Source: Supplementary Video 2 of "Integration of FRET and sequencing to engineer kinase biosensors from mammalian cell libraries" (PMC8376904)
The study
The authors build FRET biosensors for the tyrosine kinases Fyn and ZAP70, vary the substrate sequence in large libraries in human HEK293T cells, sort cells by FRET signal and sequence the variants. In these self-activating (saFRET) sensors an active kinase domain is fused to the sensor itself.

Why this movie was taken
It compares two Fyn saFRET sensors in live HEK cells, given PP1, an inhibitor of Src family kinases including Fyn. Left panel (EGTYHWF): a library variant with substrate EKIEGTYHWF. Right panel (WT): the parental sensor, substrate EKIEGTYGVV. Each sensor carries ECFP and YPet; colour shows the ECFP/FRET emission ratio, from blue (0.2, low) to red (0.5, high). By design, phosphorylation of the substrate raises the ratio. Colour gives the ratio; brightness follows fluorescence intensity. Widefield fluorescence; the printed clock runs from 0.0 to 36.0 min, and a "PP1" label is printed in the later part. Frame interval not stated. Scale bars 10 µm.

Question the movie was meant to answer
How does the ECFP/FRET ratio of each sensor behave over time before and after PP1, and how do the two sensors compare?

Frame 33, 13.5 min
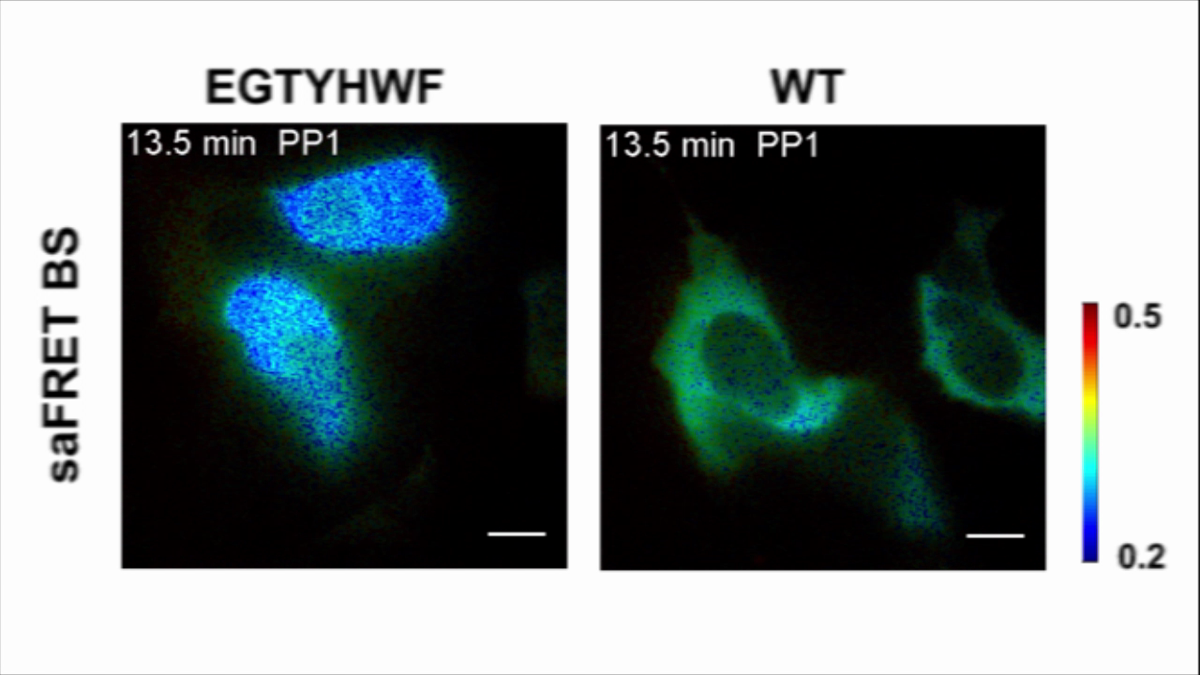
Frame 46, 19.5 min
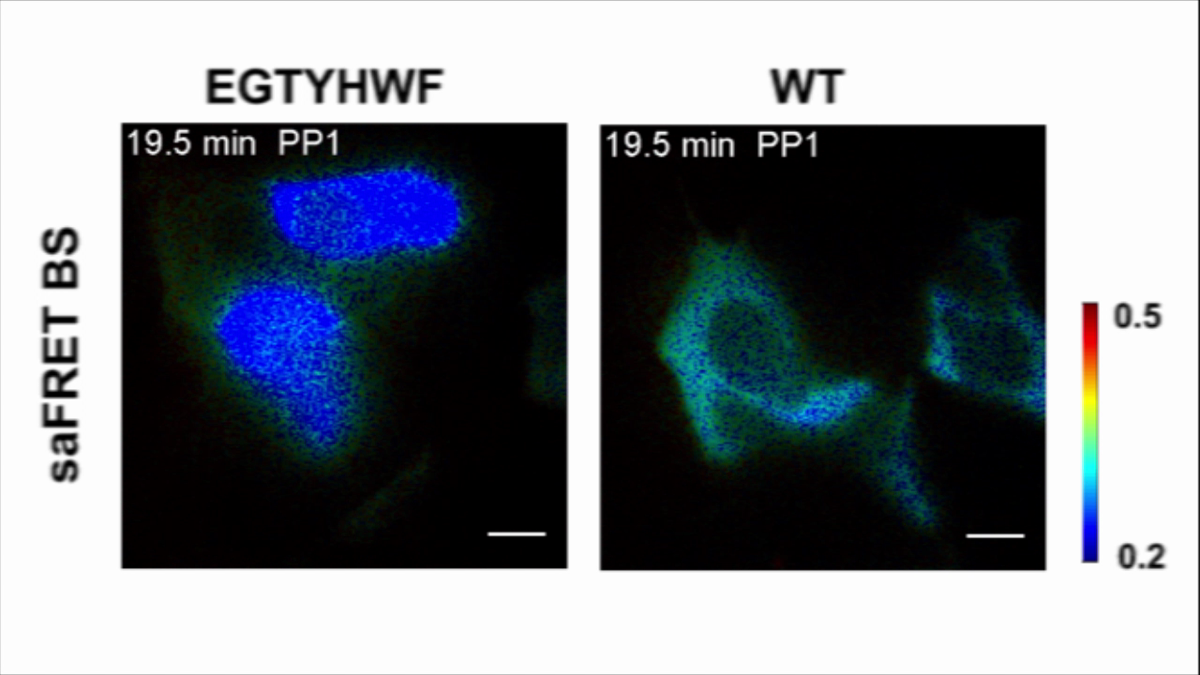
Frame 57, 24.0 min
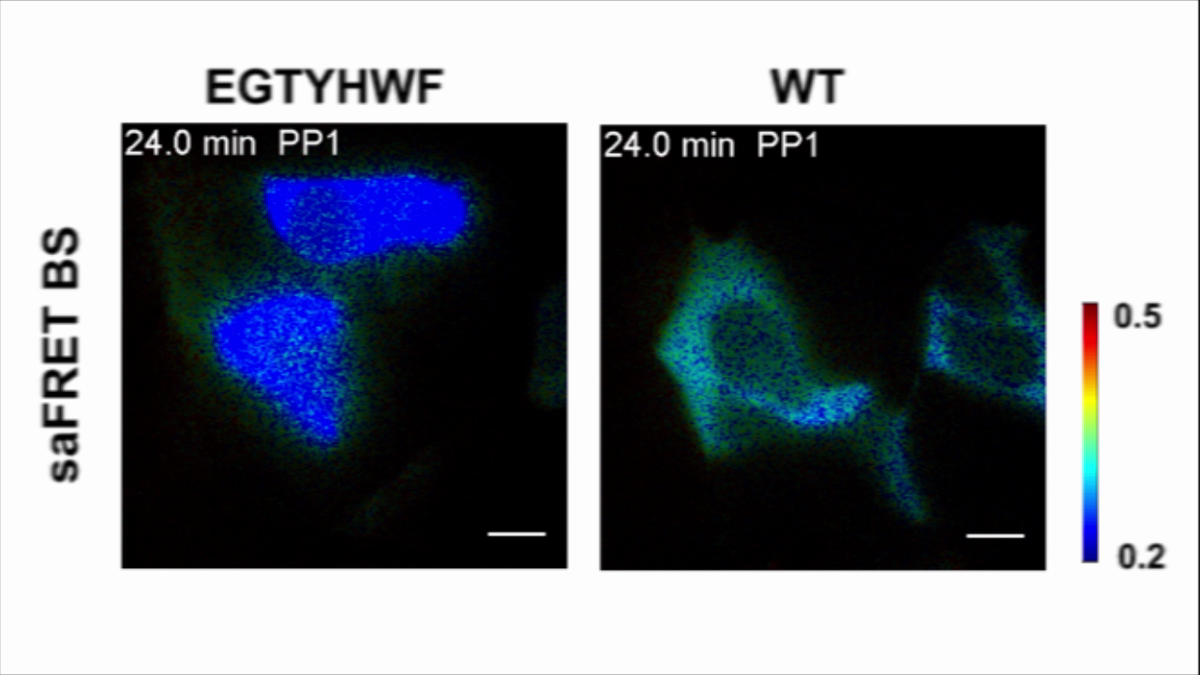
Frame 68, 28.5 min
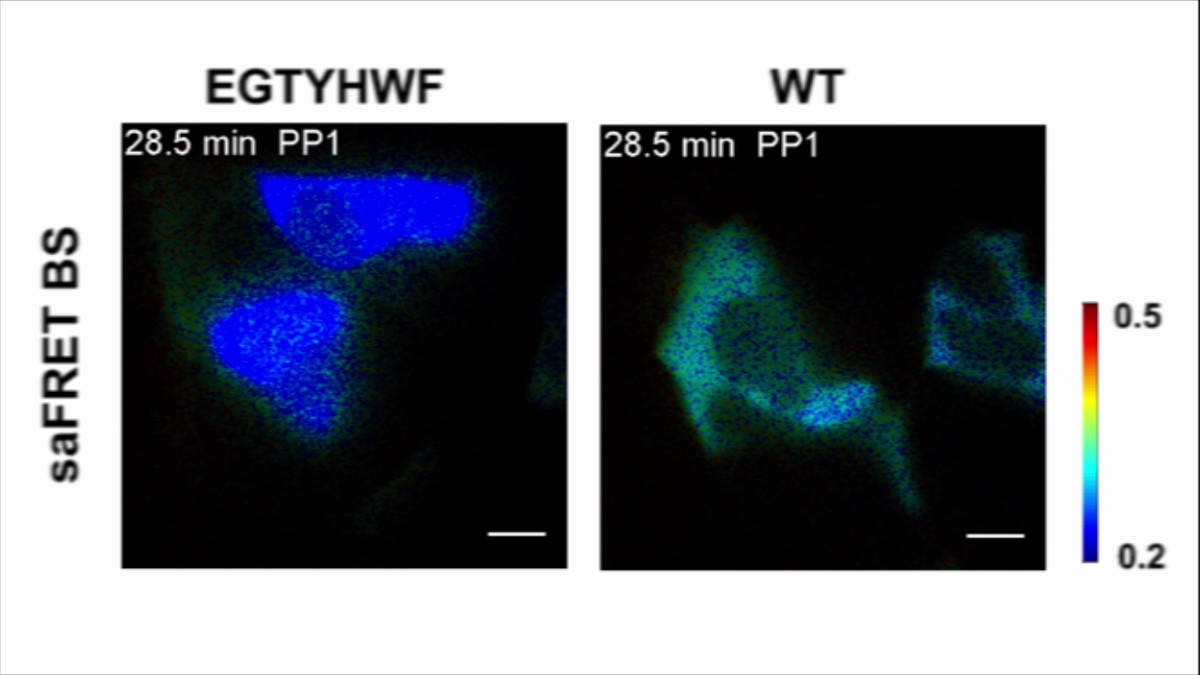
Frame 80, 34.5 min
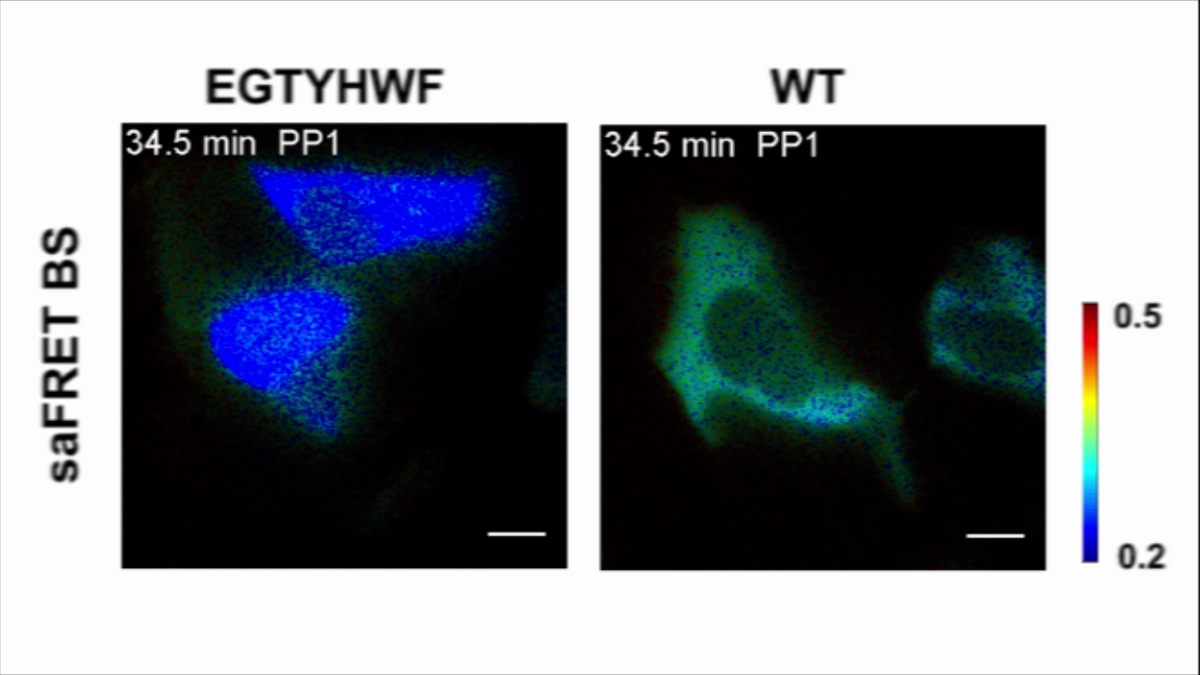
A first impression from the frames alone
The two sensors cross and settle at different floors under the same inhibitor. Seen: the variant falls from about 0.43-0.48 to about 0.24. WT falls from about 0.38-0.40 to only about 0.29-0.32, then stays flat above the variant for over 15 min. If PP1 fully blocked Fyn and only substrate phosphorylation set the ratio, the floors should match unless the unphosphorylated states differ in FRET. Inference: WT may have a higher unphosphorylated ratio, weaker SH2-independent packing of the unphosphorylated sensor, a phosphatase-resistant or PP1-insensitive fraction, or more background. The three changed residues after the tyrosine may therefore lower the OFF state as well as raise the ON state, giving two separate sources of dynamic range.

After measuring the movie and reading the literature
Two Fyn sensors stop at different inhibited levels
After the same Fyn inhibitor, the improved sensor falls further than the original one, a difference the paper already plots; a dead-kinase control in the paper hints that the original sensor may stop short of its true "off" level, but the cause is untested.

Seen: in this movie 2 of 2 EGTYHWF cells end below 2 of 2 WT cells. Decoded against the printed bar, the variant falls from about 0.44 to 0.24-0.25 after PP1 and WT from 0.38-0.40 to about 0.29-0.30. The curves meet at 9 min and have crossed by 10.5 min. The bar is one colour below about 0.2375, so the gap is if anything understated. At matched display brightness it remains (0.248 vs 0.294), although dim pixels drift to 0.32-0.33 and the brightest WT pixels read 0.277, so some background is present. WT also steps to 0.319 in the last two images, with a background colour change.

Already in print: Fig. 2c shows these cells, and Fig. 2e plots the floors, near 0.47 of baseline for EGTYHWF (28 cells) and 0.63-0.67 for WT (99 cells). Supplementary Figs 3 and 4 show a range of floors across substrates.

Untested: the cause. The decisive tests, a phosphotyrosine blot after PP1, kinase-dead or Y-to-F EGTYHWF, and raw background-subtracted channels, are not in the material opened. The first reader suggested that the three new residues lower the OFF state. The paper's control argues against a high WT OFF state as the simple reason: the kinase-dead sensor with WT substrate reads about 0.17, while active WT stops at about 0.26-0.275. In Video 1 at matched brightness the values are 0.243 and 0.212, and Video 3 shows the same order for ZAP70. Pooled WT also climbs from 0.63 to 0.67 while PP1 is present. This fits incomplete clearing of phosphorylated WT sensor.

Against that reading: a dead kinase may change packing or expression; my decode puts kinase-dead at 0.20-0.21, not 0.17; it drifted up slightly after PP1; dim kinase-dead pixels reach 0.236; the 2 WT movie cells lack the early rebound; and the broad WT response could partly come from broad baselines. Residual kinase, slow phosphatase access and SH2 shielding, which one ZAP70 model assumes, all remain open. A lower variant OFF state is not excluded.

Two other limits. The higher start of 2 variant cells lies within the WT baseline range, so a higher ON state is not shown. Lower floors are not a rule for improved sensors: in Video 4 only 1 of 2 ends below WT.

Verdict: real, already plotted; two-source dynamic range is not shown, and residual phosphorylation is a better but untested reading.

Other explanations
1. WT has an intrinsically higher unphosphorylated ratio than the variant (about 15% as main cause). For: the screen also selected for low ratio with dead kinase; a fixed WT floor with varied baselines would explain part of the WT spread. Against: kinase-dead WT lies below the active WT floor (Fig. 1e; Video 1); pooled WT rebound. Kinase-dead EGTYHWF was not seen, so a lower variant OFF state is not excluded.
2. Background or expression difference inflates the WT ratio (about 20% as main cause). For: WT panel is dimmer; dim pixels drift to 0.32-0.33; brightest WT pixels read 0.277. Against: gap persists at matched display brightness and WT is nearly flat over V50-160; pooled per-cell data keep the order. A uniform offset in pooled data cannot be excluded without raw channels.
3. Weaker PP1 action or other dish differences in the WT cells (about 7%). For: separate panels; these cells fall until about 16.5 min, slower than pooled WT. Against: same order in pooled data.
4. Colour-bar artefact (about 2%). Against: saturation hides values below 0.2375 and so shrinks the gap.
5. Two separate gains, higher ON plus lower OFF (about 1% as shown here). The 2 variant cells start higher (0.44 vs 0.38-0.40), but this lies inside the WT baseline range of Fig. 1e (about 0.28-0.48); 2 cells cannot show a higher ON state.

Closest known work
PMC8376904 (source, opened): nearest; same cells, same floors. What is left as new is only a reading of its control, not a new observation.
PMC11048185 (opened in passages): same ECFP-SH2-substrate-YPet design for CSK, three substrates and Y/F mutants, PDGF stimulation; no inhibitor floor in the passages read.
PMC8892339 (opened in passages): its standard model assumes SH2-bound phosphotyrosines are shielded from phosphatase; it then shows CD45 speeds ZAP70 tandem SH2 release. A possible mechanism only, in a different system.
PMC10065799 (opened in passages): residues around the tyrosine alter c-Src phosphorylation (favouring +3 Phe, as in EGTYHWF) and c-Src SH2 binding; no live sensor floor in the passages read.

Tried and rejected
Held copies excluded. First segmentation run printed no numbers, repeated. Colour saturation tested: it makes the gap conservative. Brightness matching: the gap stays, but background bias is visible. WT step at 34.5 min: sharpness 3.01 to 3.18, area stable, background colour shifted; not read as biology. General rule that improved sensors have lower floors: rejected; on the Video 4 bar SREYACI ends at 0.296, SREYYDM at 0.310, WT at 0.307. Argument from the wide WT spread: withdrawn as decisive, since varied baselines also produce it. Literature searches found no paper on substrate-dependent floors of a self-activating tyrosine kinase sensor; they cover open titles and abstracts only.

